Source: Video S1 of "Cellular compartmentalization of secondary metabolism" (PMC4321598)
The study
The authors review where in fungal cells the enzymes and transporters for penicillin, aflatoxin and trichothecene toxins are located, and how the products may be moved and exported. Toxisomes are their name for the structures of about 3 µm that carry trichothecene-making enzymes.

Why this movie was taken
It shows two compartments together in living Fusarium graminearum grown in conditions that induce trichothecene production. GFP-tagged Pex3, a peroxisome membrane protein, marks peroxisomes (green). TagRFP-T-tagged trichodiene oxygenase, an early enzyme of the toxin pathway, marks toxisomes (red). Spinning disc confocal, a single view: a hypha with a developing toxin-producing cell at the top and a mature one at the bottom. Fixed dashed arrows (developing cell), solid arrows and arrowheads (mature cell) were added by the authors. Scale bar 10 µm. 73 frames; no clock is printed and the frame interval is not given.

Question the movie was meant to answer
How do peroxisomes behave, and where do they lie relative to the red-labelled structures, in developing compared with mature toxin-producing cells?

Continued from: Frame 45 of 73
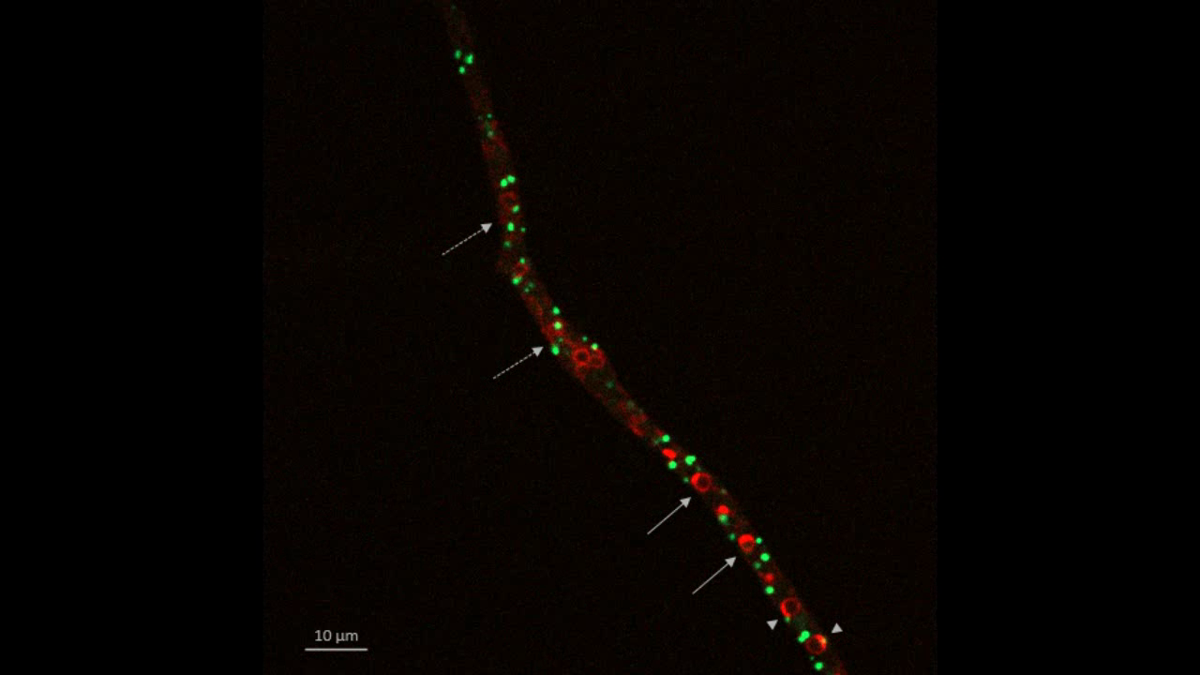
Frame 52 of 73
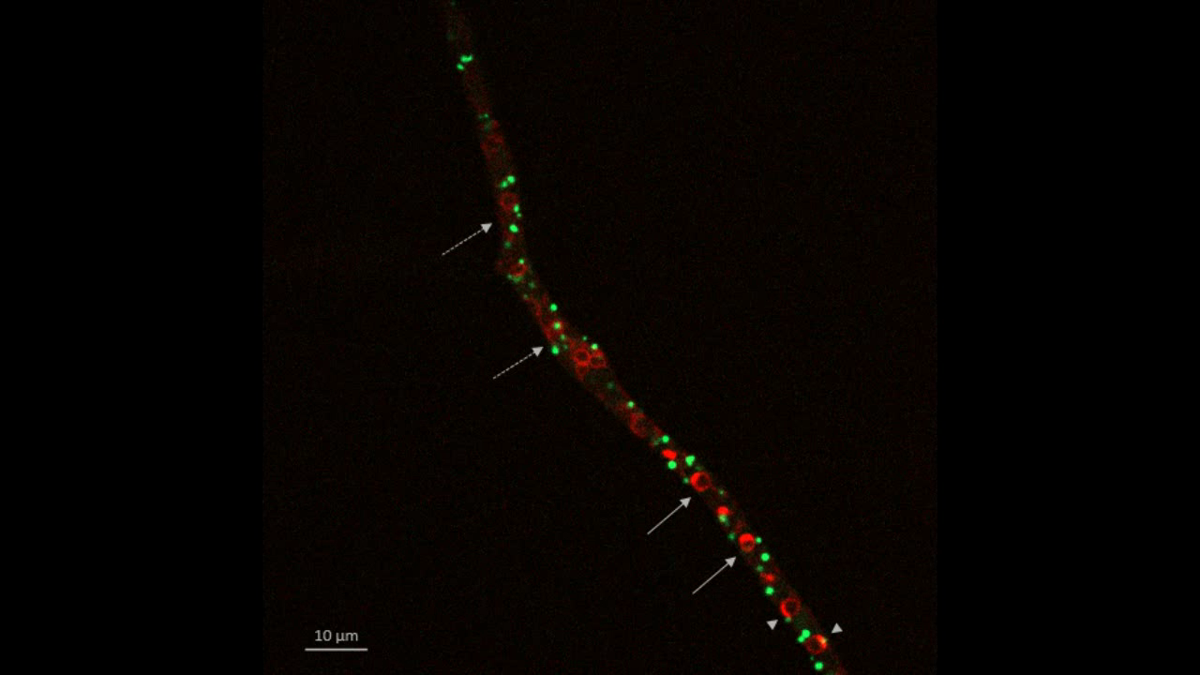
Peroxisomes in the developing cell are still exchanging neighbours, but some contacts now last. Beside the upper dashed arrow, a small peroxisome holds still next to a bright one, then moves about 2 µm away from the bend to the peroxisome by the faint oxygenase ring and stops there. This repeats the pause-then-run pattern expected of intermittent motor transport. The pair at the far end of that ring, in contrast, stays together throughout the interval. By the lower dashed arrow, the peroxisome over the oxygenase patch shifts about 1 µm to touch its neighbour, then slips back. That return might reflect an elastic tether to the ER, or simply jiggling in a crowded space.

At the bend, a bright peroxisome next to the ring fades, probably by leaving focus, while the dim one at the ring's edge stays. This longer stay strengthens the case for association, though it does not prove a tether. Between the two cells, another peroxisome brightens without moving, so it probably rose into focus.

In the mature cell, rings and peroxisomes again keep their arrangement, and the one at the first arrowhead stays at its new place on its ring.

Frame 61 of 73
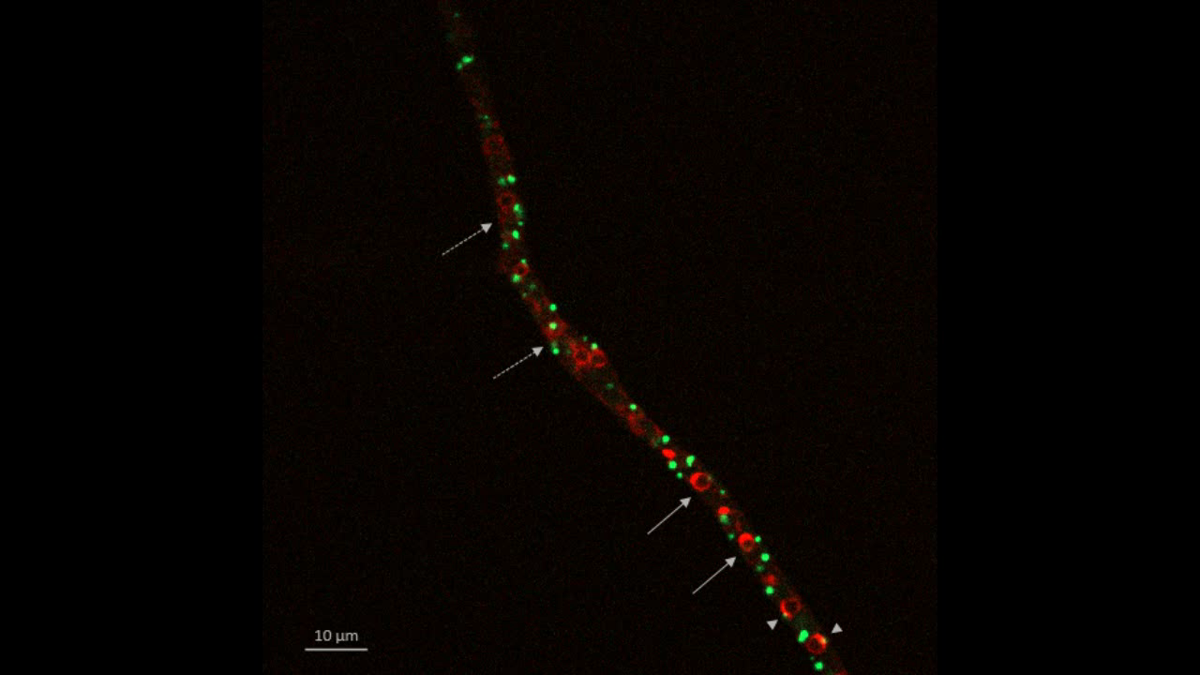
Even the mature cell's peroxisomes are not completely fixed. Beside the upper solid arrow, a small peroxisome holds still against the oxygenase ring until near the end of the interval, then steps about 1.5 µm away within two frames, toward a brighter neighbour. Restraint is better described as strong but not absolute. Either its contact was mere proximity, or a weak tether let go. At the first arrowhead, the peroxisome slips back almost 1 µm along its ring, undoing its earlier slide while staying in contact, which fits a loose or sliding attachment. The other peroxisomes there stay put.

In the developing cell, the bright peroxisome by the upper dashed arrow moves more than 1 µm toward the bend in a single frame, then stops, and the small one that had settled near the faint ring drifts about 1.5 µm the same way. At the bend, a peroxisome brightens in place against the ring, which supports my view that it had left focus. The small one stays at the ring's opposite edge, so association there remains plausible.

In the swelling, the second ring loses its outline while the first and third persist, probably through focus or ER movement.

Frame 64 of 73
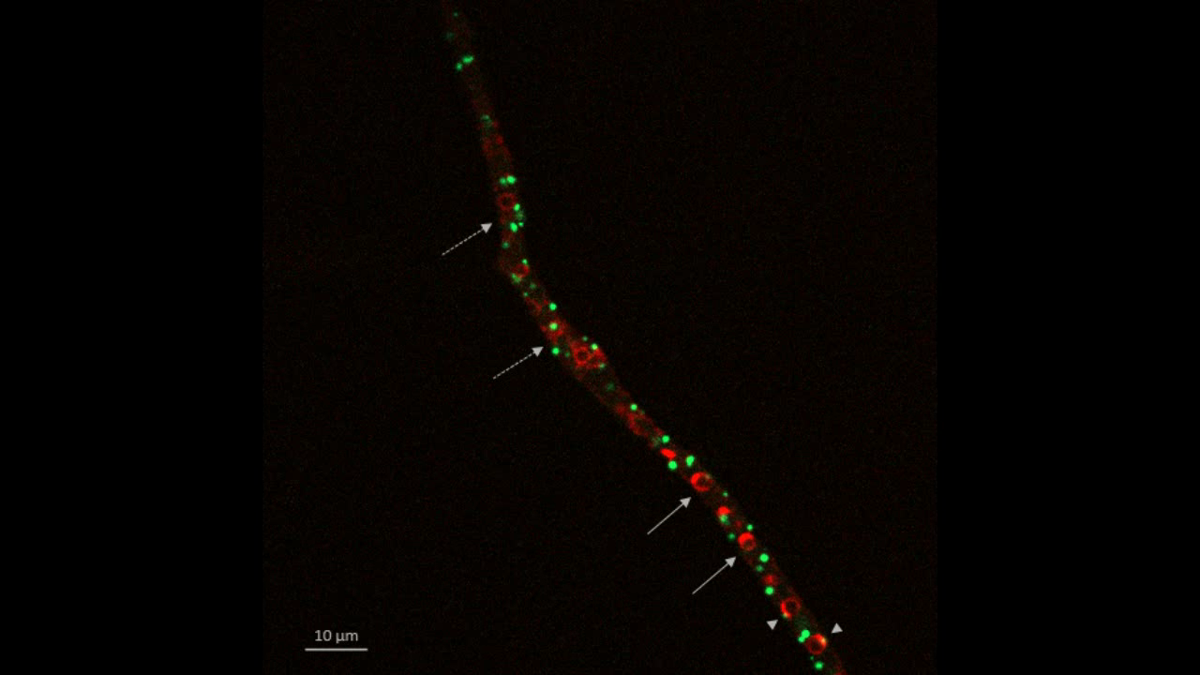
Some peroxisomes in the mature cell are mobile, and two move clearly in this interval. The small one that stepped away from the ring at the upper solid arrow continues to its brighter neighbour and can no longer be told apart from it, so it has probably docked there, although loss of focus would look similar. At the lower solid arrow, another small peroxisome moves about 2.3 µm along the flank of its ring, toward the developing cell, mostly within two frames, and stops just past the ring's end. Having lain against that ring since the start, it shows that long contact does not guarantee attachment, though it stays close. Restraint therefore seems strongest for the larger, brighter peroxisomes and those at the arrowheads, which still hold position.

In the developing cell, the bright peroxisome by the upper dashed arrow undoes its earlier step, moving about 1 µm back from the bend within a single frame. Such reversal fits a motor or carrier switch, or elastic recoil.

In the swelling, the third oxygenase ring blurs as a dim peroxisome appears beside it, probably through focus or ER movement.

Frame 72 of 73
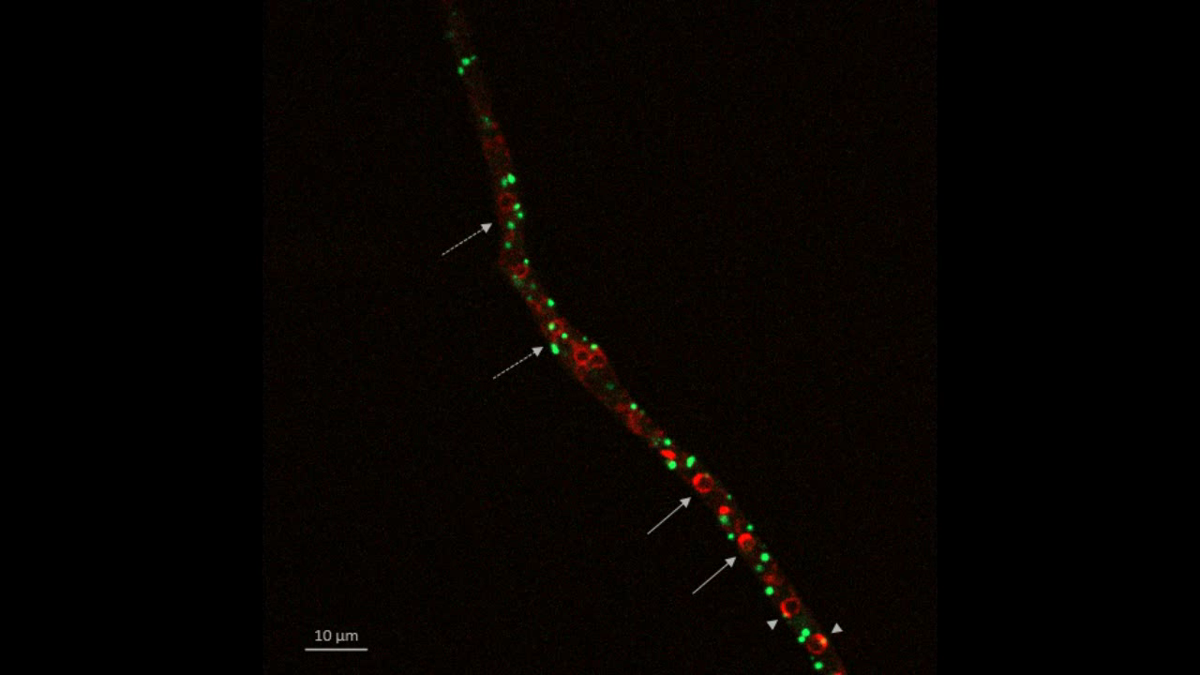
Peroxisomes in the developing cell are still regrouping at the end of the movie. Beside the upper dashed arrow, a small one creeps about 1.5 µm away from the bend, leaving its bright partner. In the cluster at the far end of this cell, an elongated body resolves into a larger and a smaller peroxisome, again more likely separation than fission. By the lower dashed arrow, a small peroxisome appears near the oxygenase patch while a nearby one becomes elongated; arrival of dim neighbours or a focus change could explain both. The patch itself now shows a dark centre and reads as a ring, with a peroxisome still lying over it, so it too may be ER around a nucleus.

In the swelling, the third oxygenase ring sharpens again as the dim peroxisome beside it disappears, so its earlier blur was reversible rather than breakdown.

In the mature cell, small peroxisomes shift by less than 1 µm, and those at the arrowheads remain with their rings. Restraint, by tethers or crowding, therefore lasts throughout for most peroxisomes there. Peroxisomes in the developing cell roam more, though the pair at the end of the ring above the upper dashed arrow and the one at the bend ring have stayed in place. One hypha cannot show that maturation causes this difference or that peroxisomes supply precursors.

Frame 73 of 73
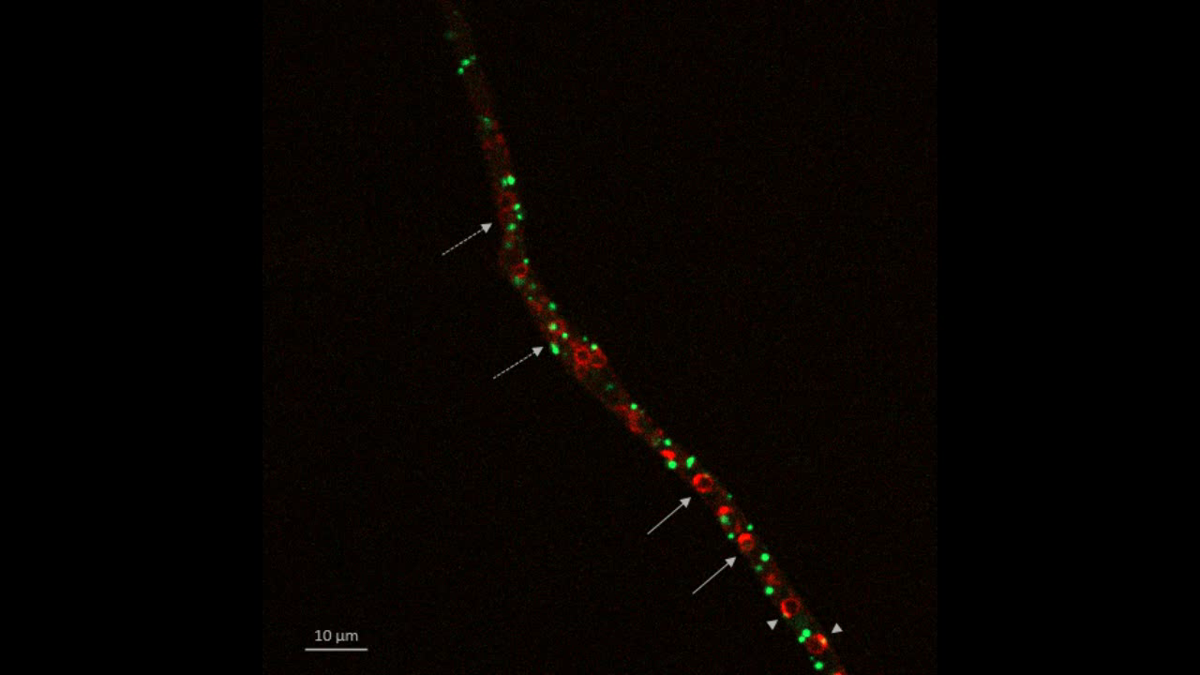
The organelles hardly change in this last single-frame step. In the developing cell, a peroxisome between the bend and the lower dashed arrow shifts about half a micrometre toward the swelling, and the small one below the upper dashed arrow dims, probably by drifting out of focus. Both changes are too small to count as transport. Even the mobile peroxisomes therefore spend most of their time paused, as expected if they engage motors or carriers only intermittently.

The small peroxisome stays at the edge of the oxygenase ring near the bend, so association there remains plausible. In the mature cell, the rings and the peroxisomes at the arrowheads keep their arrangement. Because both cells are nearly still over one frame, this step does not test the difference in mobility, which rests on the longer record. That record suggests stronger restraint in the mature cell, but cannot separate tethering from crowding.

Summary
*Fusarium graminearum* concentrates trichodiene oxygenase, an early trichothecene enzyme, in remodelled ER; other work shows that its rings and crescents enclose nuclei (PMC5347122). This hypha shows two states of that system side by side; frame numbers are the only time scale. In the mature cell, the oxygenase fills bright rings and compact patches from frame 1 to 73, and most neighbouring peroxisomes, marked by Pex3, hold position. Exceptions are small ones that step or creep 1-2.5 µm (around frames 41-45 and 58-64) and one at an arrowhead that slides along its ring and partly back (frames 38-60). In the developing cell, the oxygenase is weaker and mesh-like, with dim rings. Peroxisomes there pause, then run about 3-7 µm, in both directions (frames 5-38), pairing and parting. Some reverse (frames 38-45 and 56-64). Stationary neighbours and opposing runs argue against bulk flow and fit intermittent transport, perhaps hitchhiking on microtubule-borne endosomes as in other fungi (PMC5176036), though no motors or tracks are labelled and actin cannot be excluded. Later displacements are shorter, about 1-2.5 µm (frames 45-72). No dim ring visibly brightened into a mature one.

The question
The movie answers this largely for mobility, only partly for association. Steps above half a micrometre per frame are about five times commoner in the developing cell (roughly 6% against 1% of peroxisome steps). An earlier study by this group likewise found peroxisomes often non-motile in toxin-producing cells and highly mobile in non-producing ones (PMC3646755). Contacts in the developing cell with each other and with oxygenase structures are often brief (frames 5-38), but one peroxisome stays at the edge of the ring near the bend (about frames 26-73), and a pair stays together above the upper dashed arrow (about frames 40-73). In the mature cell, peroxisomes lie between or against toxisomes and mostly stay; those at the arrowheads remain in contact with their rings throughout (compare frames 1, 16, 38, 48, 61 and 73). Small ones can still leave after a long stay (frames 61-64). One optical plane of one hypha cannot separate tethering from crowding, show that maturation reduces mobility, or show that peroxisomes supply precursors.

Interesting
1. In the mature cell, one arrowhead peroxisome slides along its ring without leaving it (frames 38-60), while two small peroxisomes that had sat against other rings moved off (frames 59-64). Contact may be a loose, sliding attachment for some and mere proximity for others; size or age might matter. Confidence is low to moderate, from very few events. Three-dimensional tracking, with size measured and microtubules or actin depolymerised, would test this.

2. Dim oxygenase rings in the developing cell are only a little narrower than most mature ones; two show clearly in frame 61, one above the upper dashed arrow and one at the bend, the latter smallest. All are probably ER around nuclei, so maturation may load enzyme and membrane onto an envelope already there rather than build a ring anew. I am fairly sure of the rings, less sure of the sequence. A nuclear marker, a general ER marker and imaging over hours of induction would decide.

3. Peroxisomes in the developing cell touch and separate (frames 28-38), yet one pair persists. Contacts could allow exchange, or merely reflect shared tracks. Separation is fairly secure; function is a guess. Photoactivating a matrix protein in one peroxisome would test exchange, and endosome or motor mutants would test transport.

